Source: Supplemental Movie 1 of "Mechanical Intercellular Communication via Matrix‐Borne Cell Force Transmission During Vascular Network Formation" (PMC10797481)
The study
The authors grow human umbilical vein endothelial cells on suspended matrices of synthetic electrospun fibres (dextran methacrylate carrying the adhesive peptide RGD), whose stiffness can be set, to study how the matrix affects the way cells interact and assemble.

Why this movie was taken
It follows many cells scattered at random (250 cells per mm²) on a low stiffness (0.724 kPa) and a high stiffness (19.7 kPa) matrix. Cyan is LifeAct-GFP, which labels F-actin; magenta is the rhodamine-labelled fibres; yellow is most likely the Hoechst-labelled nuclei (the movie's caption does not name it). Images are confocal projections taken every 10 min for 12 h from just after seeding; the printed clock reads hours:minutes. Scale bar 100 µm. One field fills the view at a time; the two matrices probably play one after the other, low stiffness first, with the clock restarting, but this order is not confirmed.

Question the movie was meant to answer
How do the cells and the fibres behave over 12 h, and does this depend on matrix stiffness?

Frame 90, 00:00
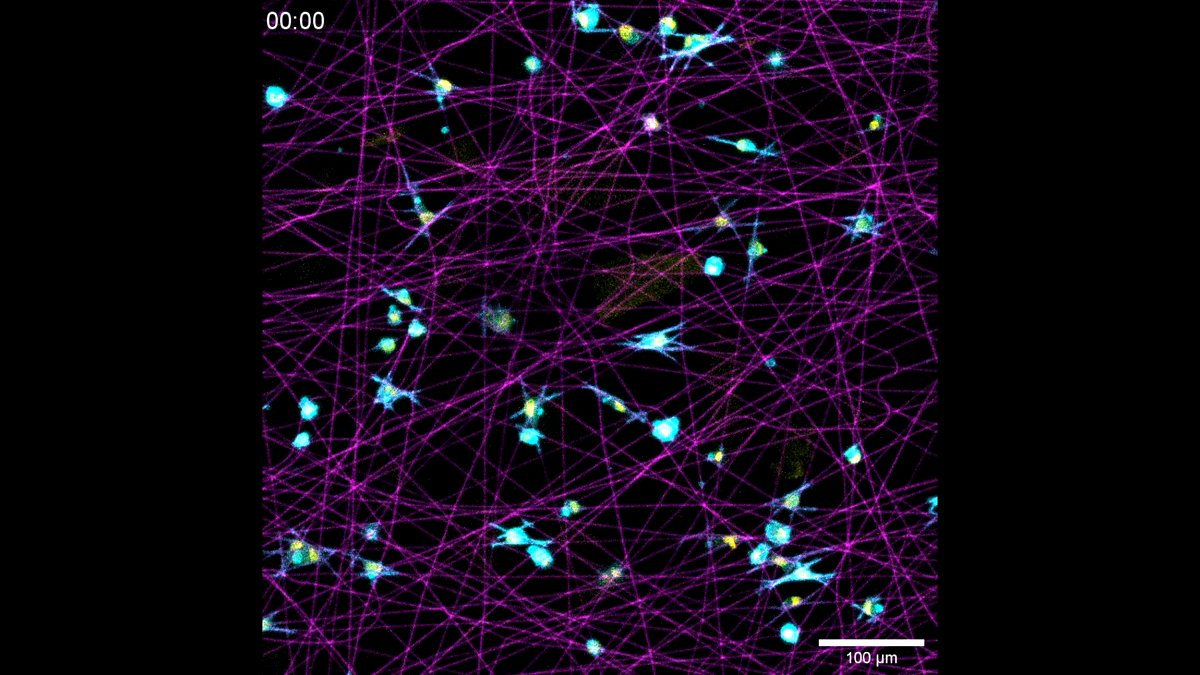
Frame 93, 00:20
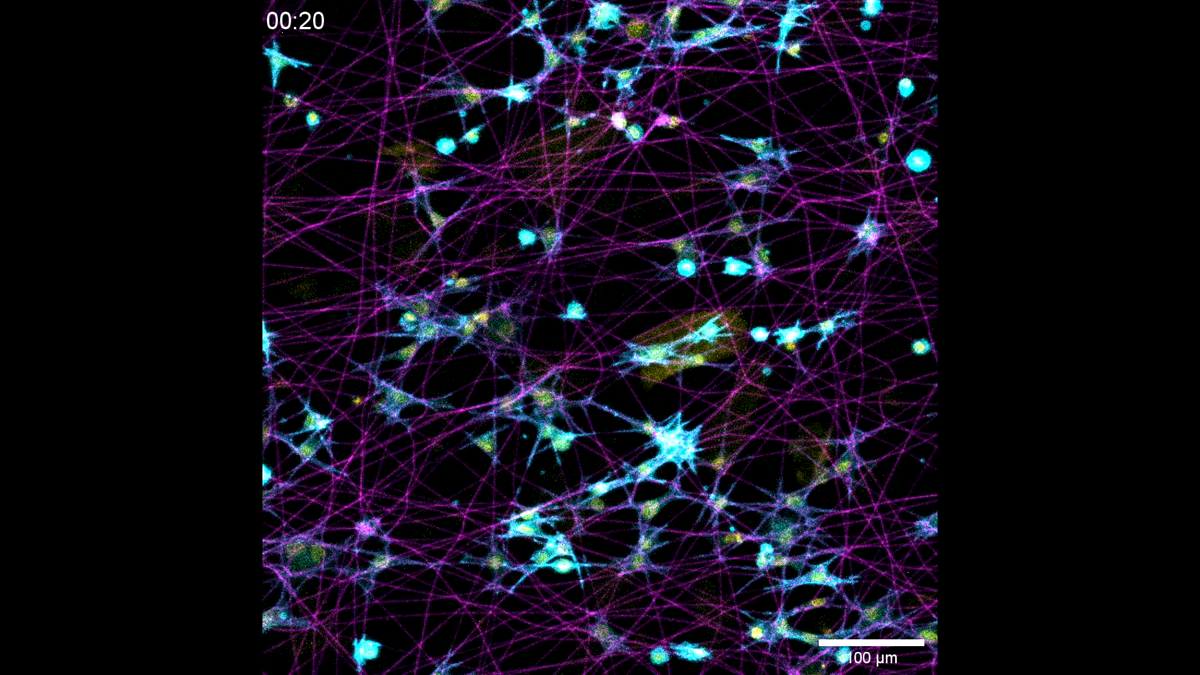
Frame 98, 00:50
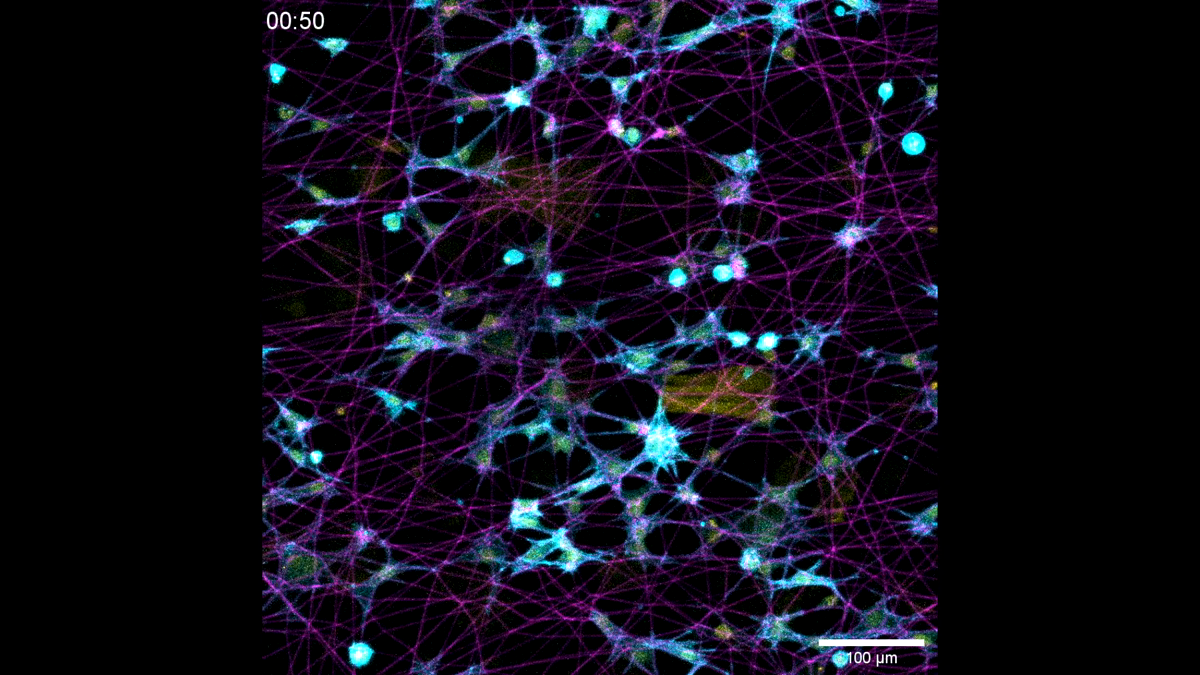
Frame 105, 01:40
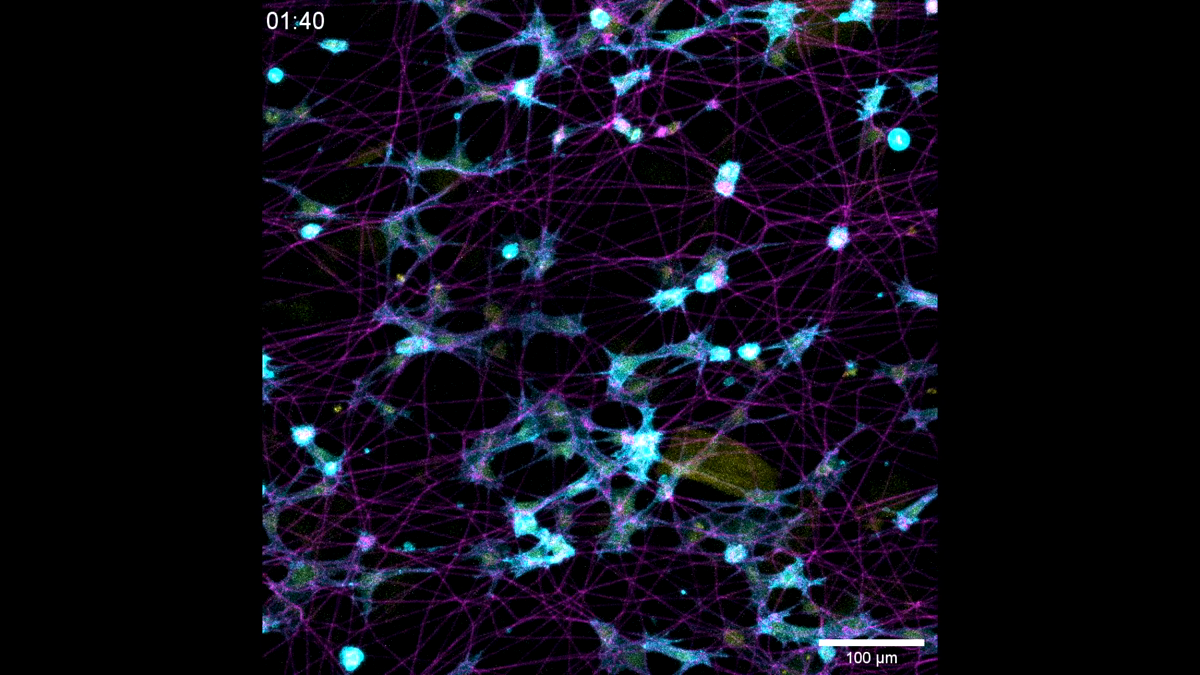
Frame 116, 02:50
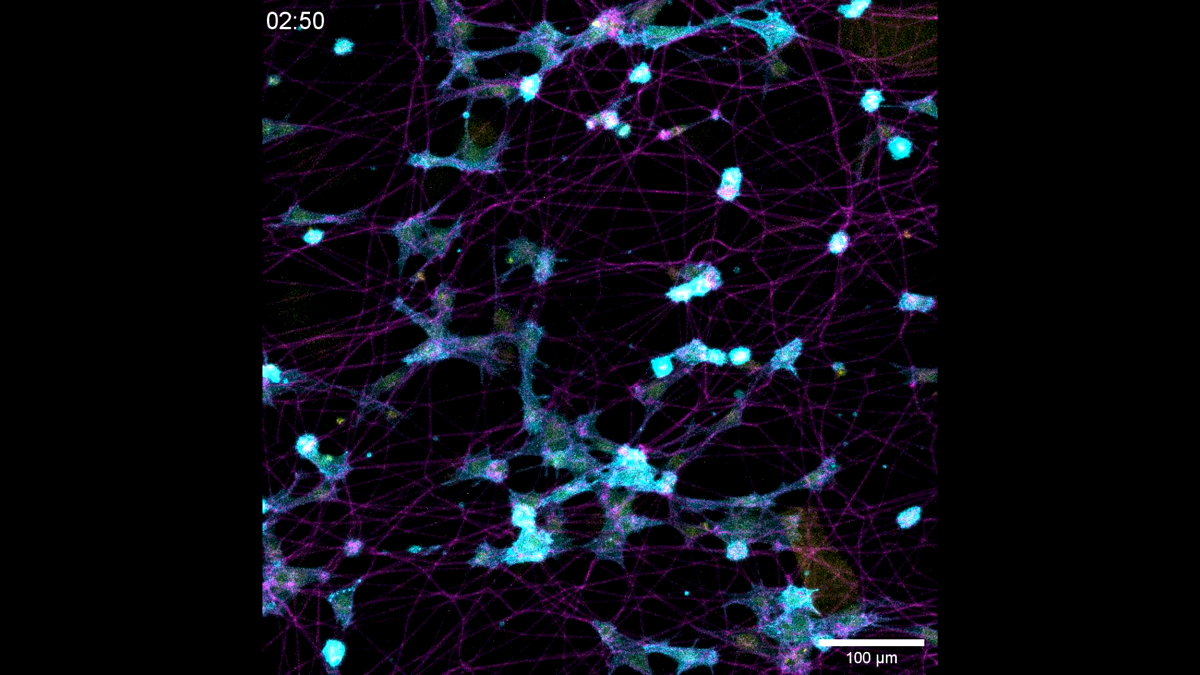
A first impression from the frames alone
Compaction followed by re-spreading runs on a similar schedule at both stiffnesses. Seen: on both meshes cells spread within about 40 minutes, shrink until about 04:00-05:00 and then spread again, although only the soft fibres are reeled in. Inference: a shared timetable points away from matrix mechanics and toward a common clock, such as recovery from detachment, secretion of the cells' own adhesive matrix, adhesion maturation, or stress from Hoechst excitation. Secreted fibronectin that makes the fibres more adhesive after several hours is a testable guess. It could also mean that the soft network's later growth depends on this second spreading phase rather than on the first pull.

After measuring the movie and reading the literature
Similar shrink-and-respread timing hides two different processes
In one movie of blood-vessel cells on a soft and a stiff fibre mesh, total cell area falls and recovers on both, but on stiff fibres the loss is mainly thin arms being withdrawn while on soft fibres the cell bodies also shrink, so the similar timing is weak evidence for a clock that ignores stiffness.

The tests that would decide the cause (replicate bulk fields, imaging without Hoechst, a shifted imaging start, blocking fibronectin) cannot be run here. The bulk evidence is one field per stiffness.

The reader saw endothelial cells on soft and stiff meshes spread, shrink and spread again on a similar schedule, and inferred a timetable independent of mechanics. The population curve is real. Total actin area peaks at about 0.8 h on both, falls 24% on soft (minimum 4.7 h) and 18% on stiff (minimum 3.7 h), then recovers. Stable focus and near-constant nuclear counts on stiff argue against defocus and gross cell loss there; loss on soft is not excluded.

Splitting the area changes the picture. Thin, fibre-following processes shrink by 41-71% in 18 of 18 measurements across both meshes and recover only partly. Cell bodies lose more on soft in 9 of 9 matched settings, though the size varies: over 5% in six of nine on soft, three of nine on stiff. The body minimum is near 4.5 h on soft in eight of nine settings and at 2.0-3.3 h on stiff. Close views agree: stiff cells trade long arms for compact polygons, and many soft cells round up on gathered fibres.

Elsewhere, sustained compaction followed by re-spreading appears in 3 of 5 soft segments, at different times, and in 0 of 3 stiff segments. The paper's averages of more than 20 single cells per stiffness show soft cells small for about four hours and stiff cells growing almost throughout.

Several results go the other way. Tile-resampled minima overlap (4.3-6.8 h soft, 2.5-6.8 h stiff), so this field alone cannot exclude a shared time. One of five stiff cells in the other movies is rounded at 04:00. A dense soft mesh lacks the long compact phase. In Figure 2G growth quickens after about 4.5 h at low and intermediate stiffness, leaving room for a shared late component.

I judge two overlapping processes most likely (about 60%): early loss of thin processes on both meshes, and stronger body compaction on soft. That fibre recruitment causes the compaction is inferred; it is the authors' existing picture, here and in their 2019 paper, which also shows secreted fibronectin on these fibres. Hoechst stress is not needed for the soft behaviour but could contribute to the stiff dip, seen only in the stained movie. Figure S2, from this same bulk experiment, gives speed and cluster size, not area. What is left unreported is modest: thin-process loss in crowded cells at both stiffnesses.

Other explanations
1) Matrix-independent clock (detachment recovery, adhesion maturation) as main cause of both dips: about 18%. For: thin-process loss and late regrowth occur on both; overlapping minima. Against: no compaction in the averaged stiff single cells, 0 of 3 stiff segments, and soft compact phases at differing times (about 1:40-5:00 in S5, 2:40-7:20 in S2). 
2) Hoechst or light stress: about 10% as main cause of the stiff dip. Bulk cells had 5 ug/mL Hoechst. For: the stiff population dip appears only in the stained movie. Against: soft single cells, whose captions name no Hoechst, still compact. Confounded by density, methylcellulose seeding, and near-UV light likely used for blue beads in S2 and S3. No dose test possible.
3) Secreted fibronectin aiding late spreading: possible contributor, about 25%, not exclusive. The group's 2019 paper reports EC fibronectin on DexMA fibres; timing and cause untested here. 
4) Display or segmentation: dim processes slipping below threshold. Explains part of the threshold dependence; processes visibly vanish in checks. About 10% as main cause.
5) Cell loss: unlikely on stiff (91 to 82 peaks), not excluded on soft.

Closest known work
PMC10797481 (source, opened): same cells and matrices; reports a soft-only delay of about four hours before lone cells spread. It does not give bulk area over time, and its stiff curve lacks a compaction phase. 
PMC6327038 (opened, passages): nearest other paper; same group, HUVEC on soft DexMA; fibre recruitment, spreading and contacts in the first four hours, then stabilisation; proposes that recruitment raises ligand density and spreading; shows EC fibronectin on fibres. It plots area/perimeter, and the passages read contain no soft-stiff comparison of an area dip. 
PMC6310885 (abstract only): fibroblast spreading in fast then slow phases over 5-120 min; no multi-hour dip in the abstract. 
PMC4432390 (abstract only): real-time population readout of protrusions; a method relation. 
PMC11468280 (abstract only): re-examines Hoechst in live imaging; bears on the rival. 
Left as new: only the loss of thin processes in crowded cells at both stiffnesses, in one field each.

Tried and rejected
Checks gave no output and were replaced by checks. The first values of S4 high (15486) and S2 high (483, 488) in checks are not used, as they may be title fades or segmentation failures. Those calls measure the largest or summed cyan objects and are noisy. S2 intermediate stiffness dips briefly (1461 to about 1010 px within 2:20) then grows, with no long compact phase. Cell-by-cell area in the bulk field was not tracked because cells merge. Defocus and gross cell loss on stiff were tested and not supported. Fibre-channel sharpness was not used because fibres reorganise.

